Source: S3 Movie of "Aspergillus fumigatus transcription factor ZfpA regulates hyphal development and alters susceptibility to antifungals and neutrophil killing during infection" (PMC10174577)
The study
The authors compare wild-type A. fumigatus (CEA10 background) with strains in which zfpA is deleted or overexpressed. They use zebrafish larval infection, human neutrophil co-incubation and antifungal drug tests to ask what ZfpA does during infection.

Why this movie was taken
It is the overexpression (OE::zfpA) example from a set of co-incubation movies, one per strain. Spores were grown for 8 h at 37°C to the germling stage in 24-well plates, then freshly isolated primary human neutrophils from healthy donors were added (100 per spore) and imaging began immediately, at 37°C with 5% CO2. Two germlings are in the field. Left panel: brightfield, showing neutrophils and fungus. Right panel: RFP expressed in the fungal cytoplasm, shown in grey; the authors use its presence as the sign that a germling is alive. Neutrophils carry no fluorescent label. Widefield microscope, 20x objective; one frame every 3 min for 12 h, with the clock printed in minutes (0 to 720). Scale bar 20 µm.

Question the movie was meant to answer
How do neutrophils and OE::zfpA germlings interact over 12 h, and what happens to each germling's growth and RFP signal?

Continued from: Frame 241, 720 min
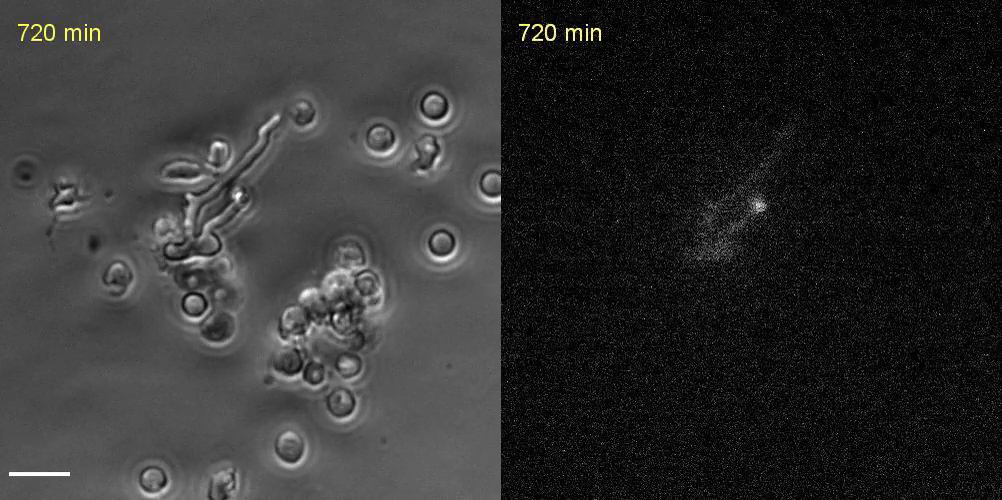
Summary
Neutrophils crawl to fungal germlings, cluster and try to kill them; a germling survives if it keeps its cytoplasm and can restart wall-building at a tip. Here neutrophils had clustered on the first germling by 0 min and on the second more loosely, then tugged and tilted both, so compact RFP at 36 min probably shows a germling on end. One neutrophil probably swallowed most of the second germling by 18–36 min, but by 57 min part of it stuck out bare. It then grew a second arm (about 108–174 min) and nearly doubled its RFP. A dense swarm gathered by 183 min and probably hauled it about 25 µm; half its RFP was gone by 186 min, the rest faded from 210 to 222 min and never returned, so it probably died. The first germling, under fewer cells, kept a steady length and RFP content until about 530 min. One arm then appeared at 531–534 min and grew at 0.2–0.3 µm/min; a second followed at 600–603 min, just as a neutrophil came off that end. Later neutrophils touched the hyphae without stopping them. By 720 min the first arm was about 50 µm long, total RFP had about doubled since 550 min, and the second arm had stalled with a bright tip body.

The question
This movie answers the question clearly for the first germling and partly for the second. Neutrophils swarmed both. The first germling kept RFP throughout, with little net growth for nearly 9 h, then escaped as two hyphae (compare 468 and 720 min; onset 531–534 min). The second grew modestly (compare 12 and 168 min), then lost RFP in two steps (177–186 and 210–222 min; compare 174, 198 and 468 min), with no outgrowth. Loss of signal fits death, but the thick swarm could hide weak RFP. The authors' wild-type movie also shows one germling losing RFP and one escaping, with long hyphae by 537 min, so this pair alone cannot show that *zfpA* overexpression caused survival; that needs counts across many germlings.

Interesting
1. The first germling resumed growth after nearly 9 h among neutrophils, with flat RFP content until then. Attack may arrest polarity reversibly, with escape once neutrophils age; swarms likewise delay *Candida* escape by nearly 11 h in other work [PMC7184738]. The delay is clear, its cause uncertain. Test: image tip-polarity and neutrophil-viability markers together, add fresh neutrophils at 8 h, and include neutrophil-free germlings.

2. The germling that grew a second arm early was the one killed. In other work branching helps *A. fumigatus* evade few neutrophils but exposes it to many [PMC5261818]. The two-step RFP loss is measured; a link to branching or septa is a guess from one cell. Test: follow many germlings with septum and membrane-integrity dyes, varying neutrophil number.

3. The second swarm stayed for about 8 h after RFP loss, but was nearly motionless from about 640 min. Residual wall or neutrophil-to-neutrophil signals may hold cells on a dead target at first, and dead cells may simply stay stuck later. Test: a neutrophil death dye, and killed germlings beside live ones, with and without leukotriene B4 receptor blockade.

4. The second arm stalled after about 660 min with RFP concentrated in a rounded tip body that began to form before new neutrophils arrived, while its sister arm kept growing. This could be local wall failure or swelling. The stall is fairly certain, the mechanism weak. Test: higher-resolution imaging with wall, membrane and septum dyes.

